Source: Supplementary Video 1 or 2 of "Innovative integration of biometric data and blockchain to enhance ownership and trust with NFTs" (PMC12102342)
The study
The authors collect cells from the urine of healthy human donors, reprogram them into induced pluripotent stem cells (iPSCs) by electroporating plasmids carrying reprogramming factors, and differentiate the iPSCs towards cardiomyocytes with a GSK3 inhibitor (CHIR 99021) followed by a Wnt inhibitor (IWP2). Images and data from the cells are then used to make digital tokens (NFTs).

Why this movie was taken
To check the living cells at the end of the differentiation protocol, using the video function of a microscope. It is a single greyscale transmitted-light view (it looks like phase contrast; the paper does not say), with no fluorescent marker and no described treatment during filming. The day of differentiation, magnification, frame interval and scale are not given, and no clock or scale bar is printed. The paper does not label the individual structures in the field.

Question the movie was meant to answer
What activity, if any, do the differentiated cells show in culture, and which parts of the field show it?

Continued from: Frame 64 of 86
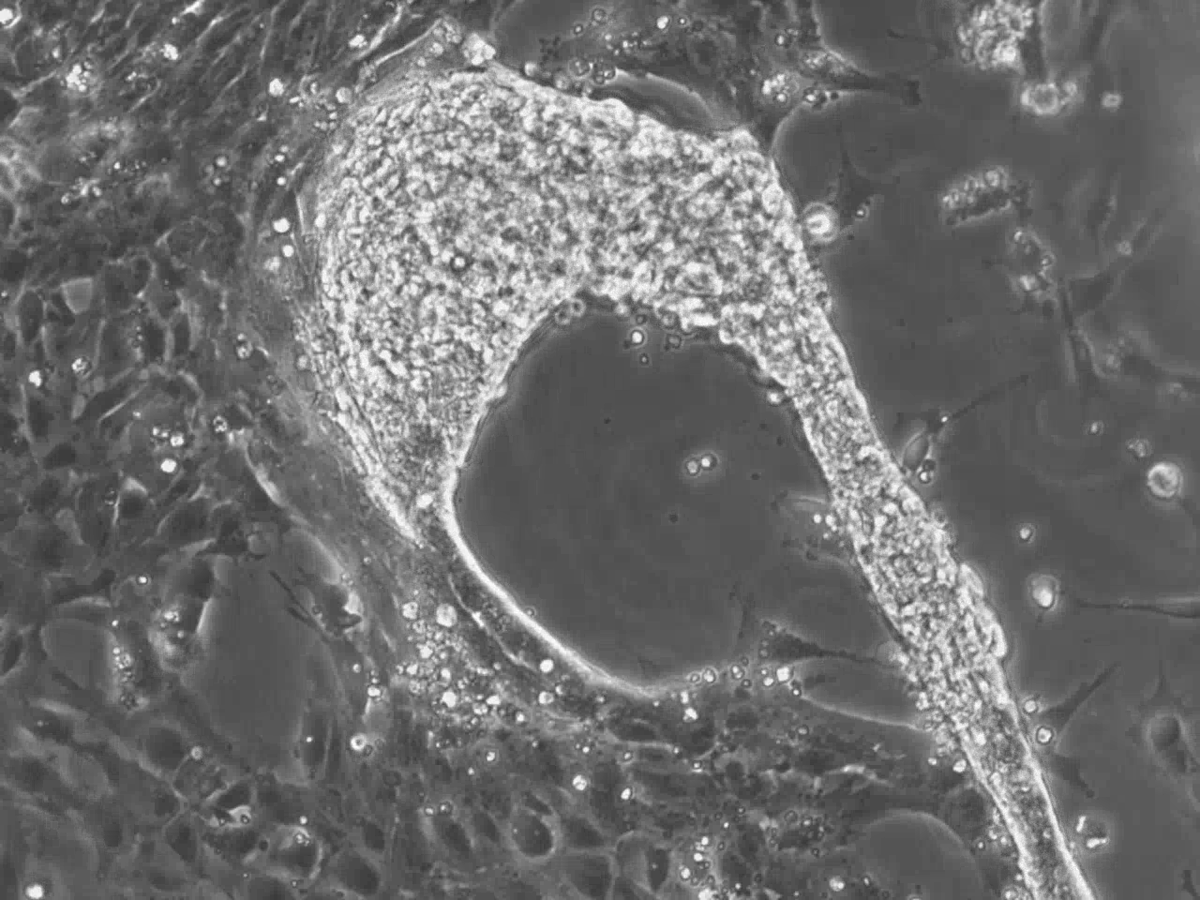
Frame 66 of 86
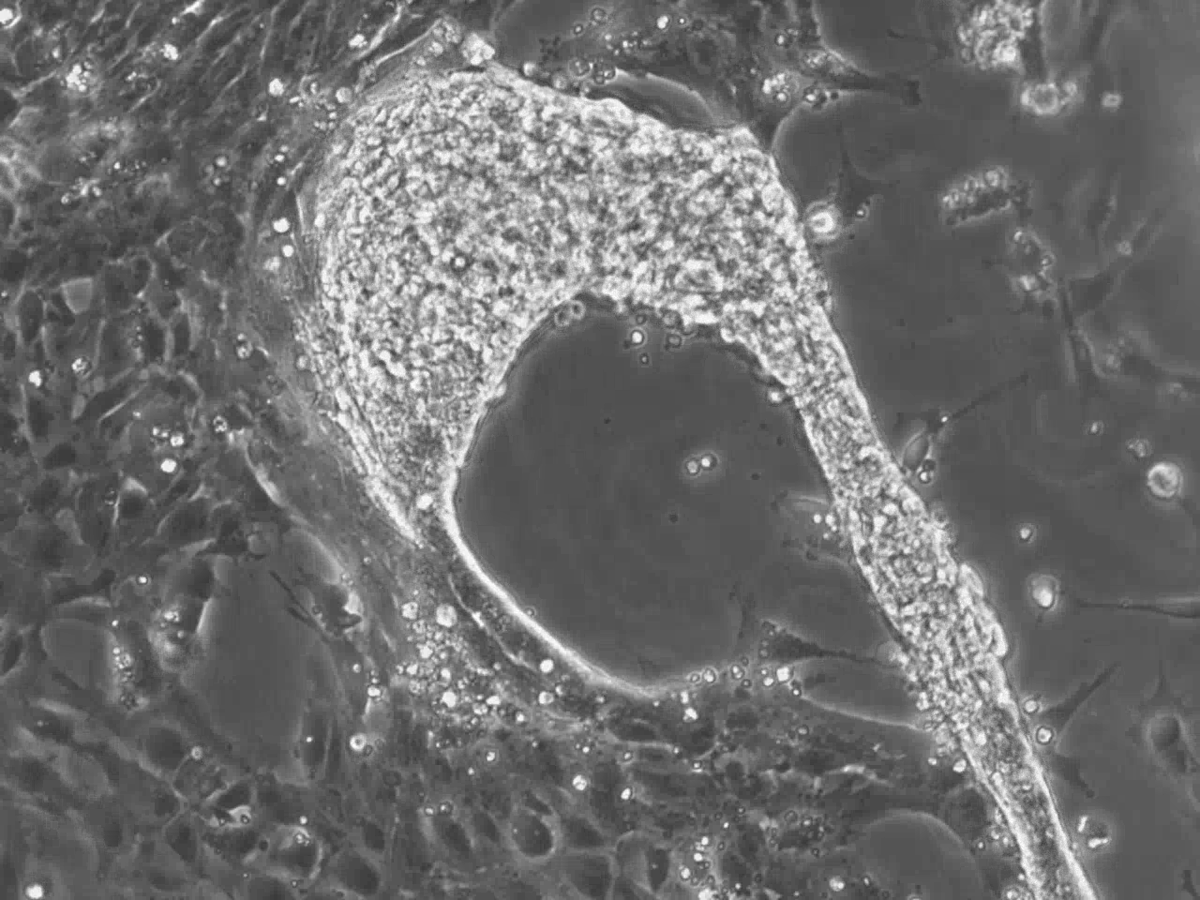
The strand nearly completes its recoil from the fourth contraction. The round body on the shoulder's outer flank moves out and slightly up, less in the second step, and is almost back at rest by frame 66. The small body on the inner margin at the top of the cable follows over the same two frames. At the crest, the attached bodies sink the last short distance toward the clearing, mostly in the first step, and the far flank is already at rest. The free body below the crest and the flat cells stay still.

The recoil spreads over about four frames and slows toward its end, as it did in the first two beats. As myosin force fades, stretched tissue and attachments probably restore shape. The middle of the cable again lags well behind, although its displacement is very small, which suggests that it recovers by slow elastic creep rather than by the fast release seen in the mass.

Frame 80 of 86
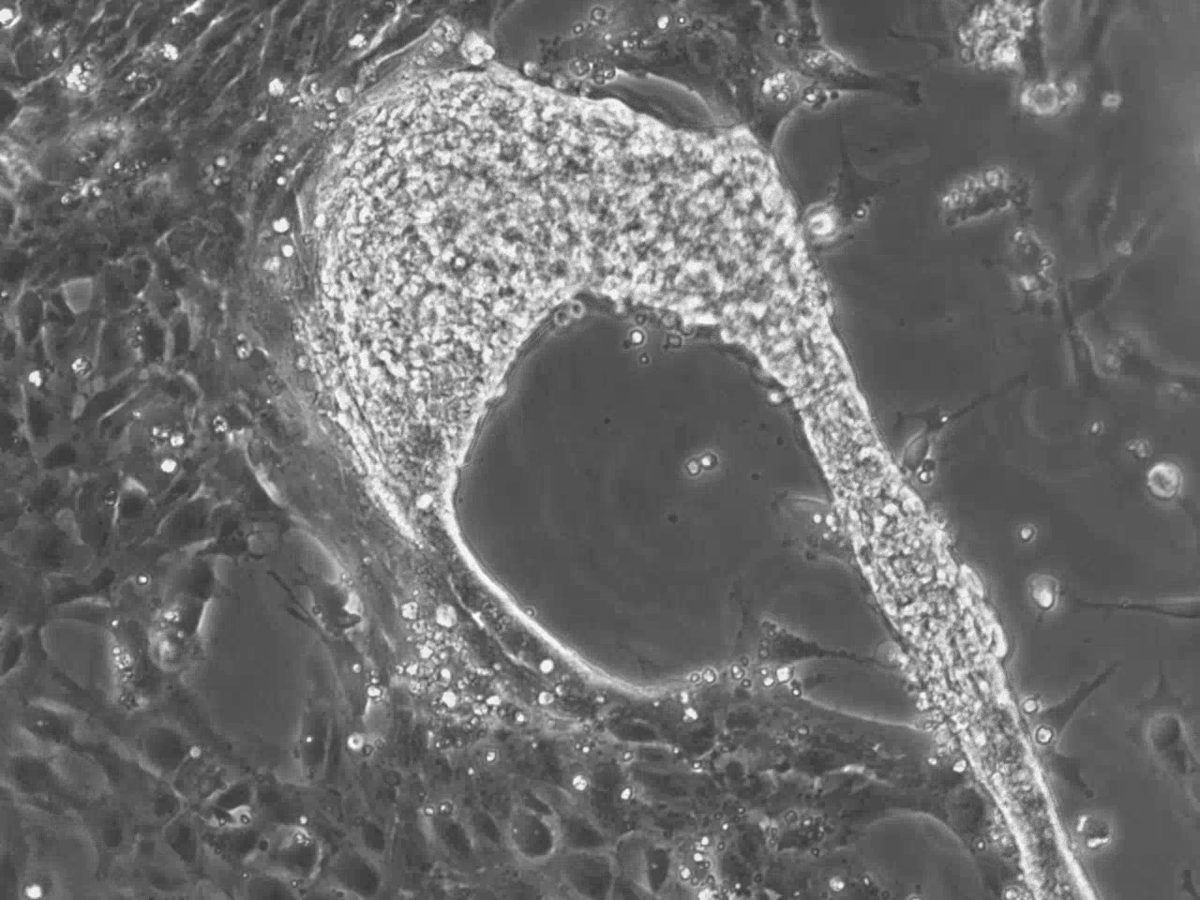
The strand finishes recoiling from its fourth contraction, rests, and then begins a fifth. The round body on the shoulder's outer flank changes little after about frame 68, and the tissue's grain stays crisp through frame 79. By frame 80 the body has moved in and down by about a quarter of a full stroke, the crest of the arch has started to lift, the lower cable has begun to sway, and the grain across the shoulder and upper cable has smeared, as at all four earlier onsets. The flat cells stay still.

This beat comes about 20 frames after the fourth, matching the first two intervals. With the skipped frames of the third beat allowed for, all four intervals are close to 20 frames, so the rhythm looks steady. That favours one dominant pacemaker region that drives its neighbours, probably through gap junctions, though its place cannot be read from motion alone.

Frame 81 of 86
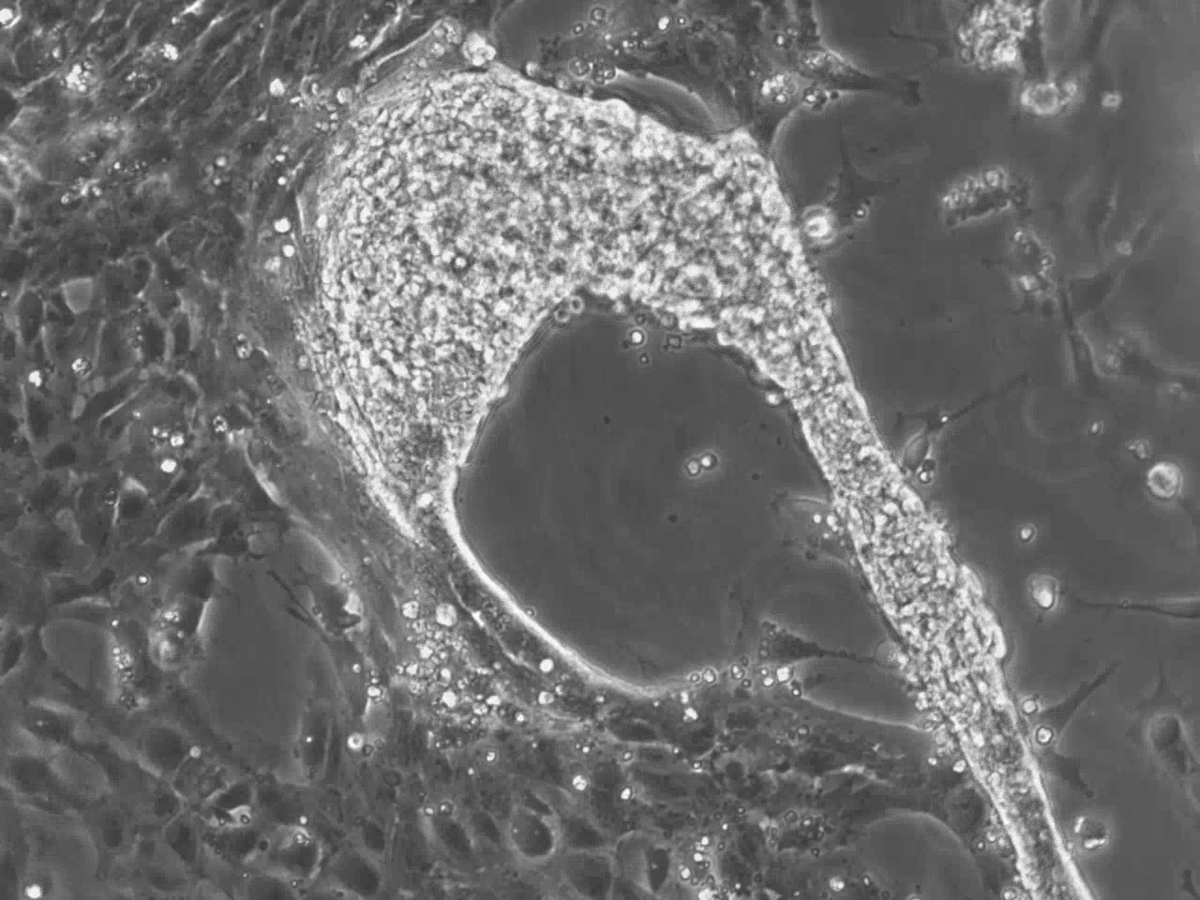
The strand shortens strongly in its fifth contraction and reaches about four-fifths of its peak displacement in this one step. The round body on the shoulder's outer flank moves in and down, the outer corner lowers, and the small body on the inner margin at the top of the cable swings into the clearing by about half as much. At the crest of the arch, the attached bodies lift, and on the far flank two small bodies that had not yet moved edge toward the mass. The free body below the crest and a bright body deep in the mass stay nearly still.

Shoulder and crest therefore draw together within the same step, as expected if cardiomyocyte-like cells are excited almost together, probably through gap junctions. The far flank starts a fraction of a frame after the shoulder, as it did in earlier beats. That might reflect excitation or force spreading from the shoulder end, or simply slack being taken up before the far side is pulled.

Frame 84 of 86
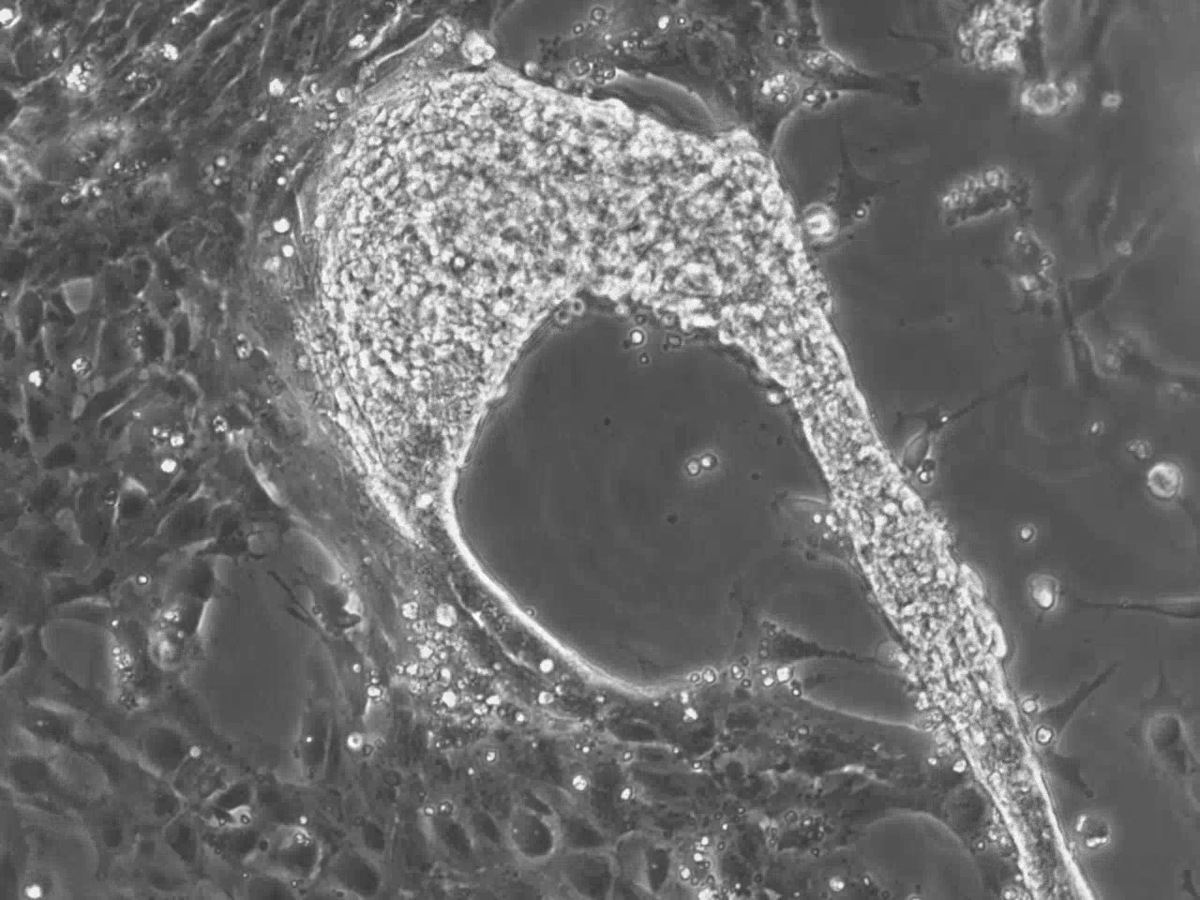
The strand peaks in its fifth contraction at frame 82 and begins to relax. The round body on the shoulder's outer flank stays close to its peak position through frame 83, then moves out and up by frame 84 to recover nearly half of its displacement; the small body on the inner margin at the top of the cable recovers a similar share. At the crest of the arch, the attached bodies sink back toward the clearing over the same frames, and the far flank moves outward.

Shoulder and crest release within the same frames, as in the fourth beat, so much of the strand loses force nearly together. Reversal about three frames after onset matches the first, second and fourth beats, so the twitch looks stereotyped. That fits cardiomyocyte-like cells repolarising and removing calcium together, probably through gap-junction coupling, though neither is visible. The recoil is still incomplete.

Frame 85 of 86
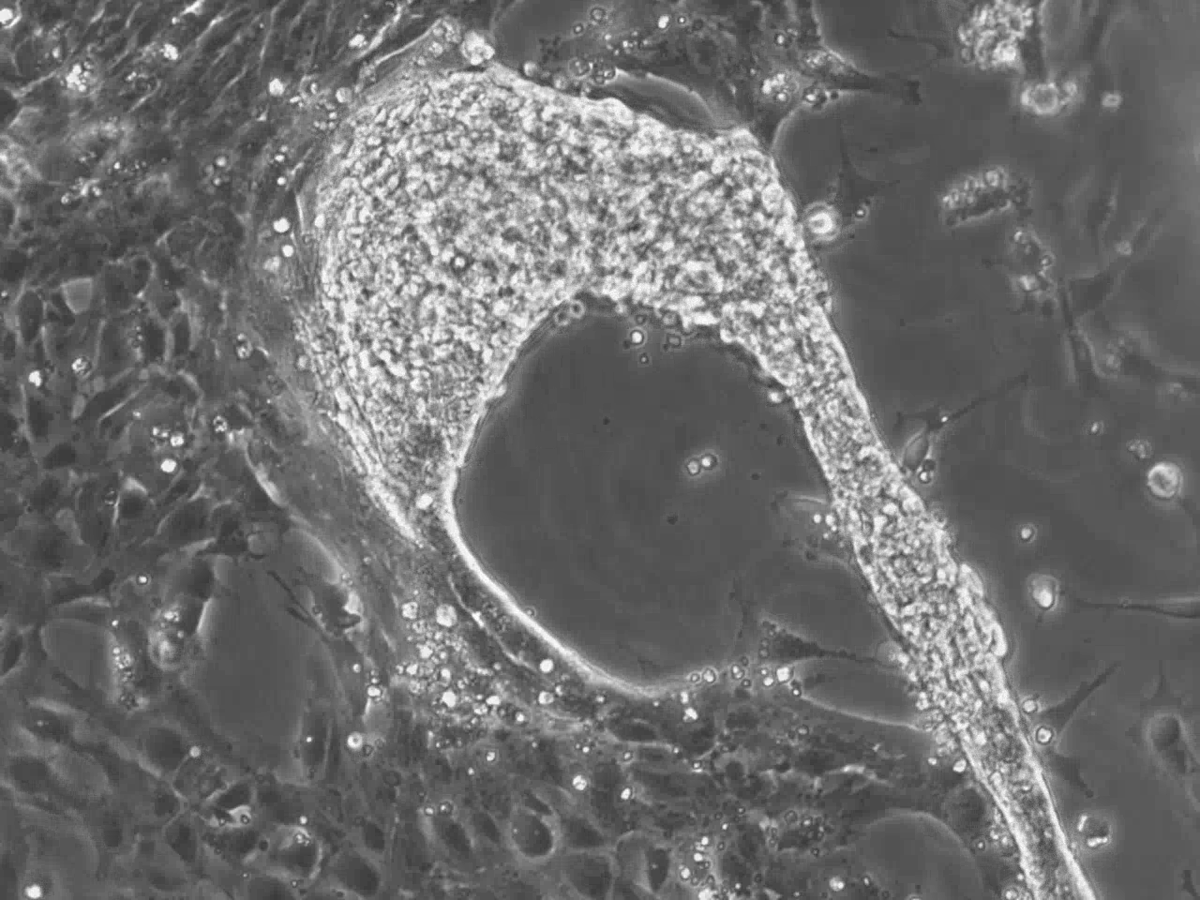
The strand keeps relaxing from its fifth contraction, so the reversal in the last note was the start of a sustained recoil. In this one step the round body on the shoulder's outer flank moves outward to within a fifth of its displacement from rest. The attached bodies at the crest of the arch sink toward the clearing by a similar share, and the small body at the top of the cable moves back out of the clearing, a shorter distance but the same fraction of its own stroke. The free body below the crest stays still.

Shoulder, crest and upper cable again recover in the same step, as expected if force is fading across the strand at once. Detaching cross-bridges probably let stretched tissue and its attachments restore length, though calcium and sarcomeres remain unseen. The upper cable's smaller travel with the same time course suggests that it moves with the shoulder; whether it also pulls, motion alone cannot tell. A full return to rest is not yet shown.

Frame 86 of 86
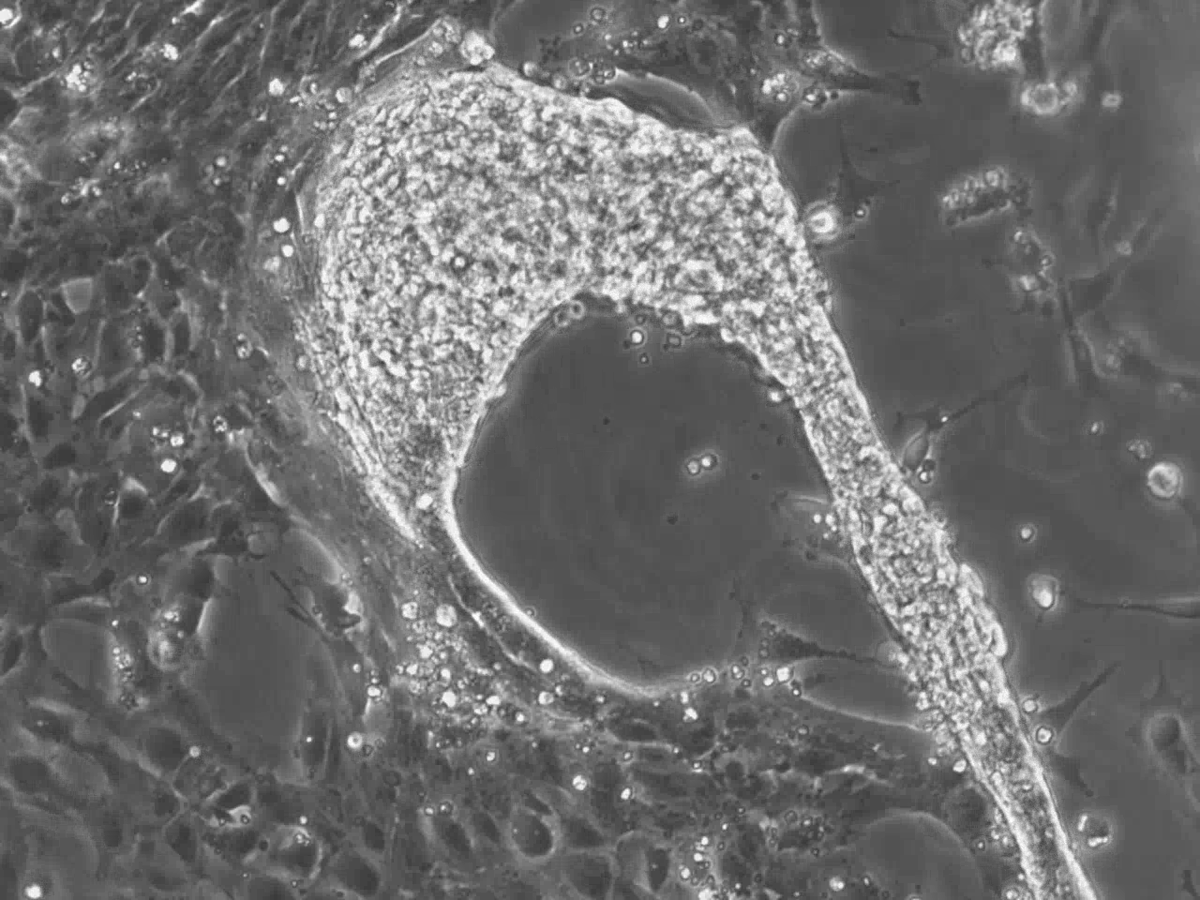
The strand has almost stopped moving, as its fifth recoil nears its end. The round body on the shoulder's outer flank edges outward to within about a twentieth of its displacement from rest, and the crest and the small body at the top of the cable settle to within about a tenth. This fits tissue with little stored tension left, but the recording ends before a settled rest can be confirmed.

Across the movie, the mass, shoulder and cable move in five matching contraction cycles while the flat sheet stays still. That is the activity expected of spontaneously beating, coupled cardiomyocyte-like cells, and it makes non-muscle tension or migration unlikely. The shoulder and its junction with the mass shrink most in each beat, so much of the force probably arises there. Onsets come about 20 frames apart; the one shorter count coincides with a probable gap in the recording. Cardiac identity, calcium cycling, pacemaker location and the true beat rate remain untested, because there is no marker and no frame interval.

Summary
The differentiated culture contains a thick, many-cell-deep mass that arches around a nearly empty clearing and narrows into a cable, beside a sheet of flat, probably non-muscle cells. The strand contracts spontaneously five times, with onsets near frames 7, 27, 47, 60 and 80. In each beat the shoulder sweeps in and down toward the clearing, the crest of the arch rises, the far half of the mass moves toward the shoulder, and the lower cable sways. Shortening peaks two to three frames after onset, and recoil takes about four frames and slows toward its end. The third recoil is missing because the recording probably skipped about eight or nine frames between frames 48 and 49.

In cardiomyocytes generally, an action potential raises calcium, myosin shortens the sarcomeres, and calcium removal lets elastic structures restore length; gap junctions synchronise neighbours. The repeated motion fits that sequence, but the movie shows only the mechanics. The last recoil has nearly ended at frame 86.

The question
The cells beat spontaneously and, once the gap is allowed for, steadily, about once every 20 frames. The mass shows it, most strongly at the shoulder, then at the crest, and more weakly on the far flank. The lower cable sways clearly, while the middle of the cable hardly moves. The flat sheet does not beat; only thin tissue beside the shoulder is dragged.

The movie answers clearly that rhythmic contraction occurs, best seen from rest to peak in frames 6–9, 26–29, 59–62 and 79–82, with recoil in 9–13, 29–33, 62–66 and 82–86. It answers only partly where force arises, because passive pull cannot be fully separated from active shortening. Cardiac identity and beats per minute remain unproven.

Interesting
First, movement is widespread but shortening is not. At peak the shoulder and its junction with the mass lose about 4% of their projected area, the far half less than 1%, and the tissue leading from it to the band stretches. This suggests that the shoulder end generates most of the force and drags the rest, with moderate confidence, since thick tissue can also change shape in depth. Calcium imaging with motion tracking, and troponin T staining, would map the active cells.

Second, the far flank starts a fraction of a frame after the shoulder in all five beats. Excitation may spread from the shoulder end, or slack may be taken up first; confidence is low. Faster imaging of voltage or calcium, before and after a gap-junction blocker, would separate them.

Third, the thin, taut band bordering the clearing is pulled toward the mass in every beat, and its displacement fades along its length to almost nothing at the far end. It therefore behaves as a stretched, anchored tether that may help recoil. Whether it is muscle is unknown. Cutting it with a laser, and staining for sarcomeric actinin, smooth-muscle actin and collagen, would test this.

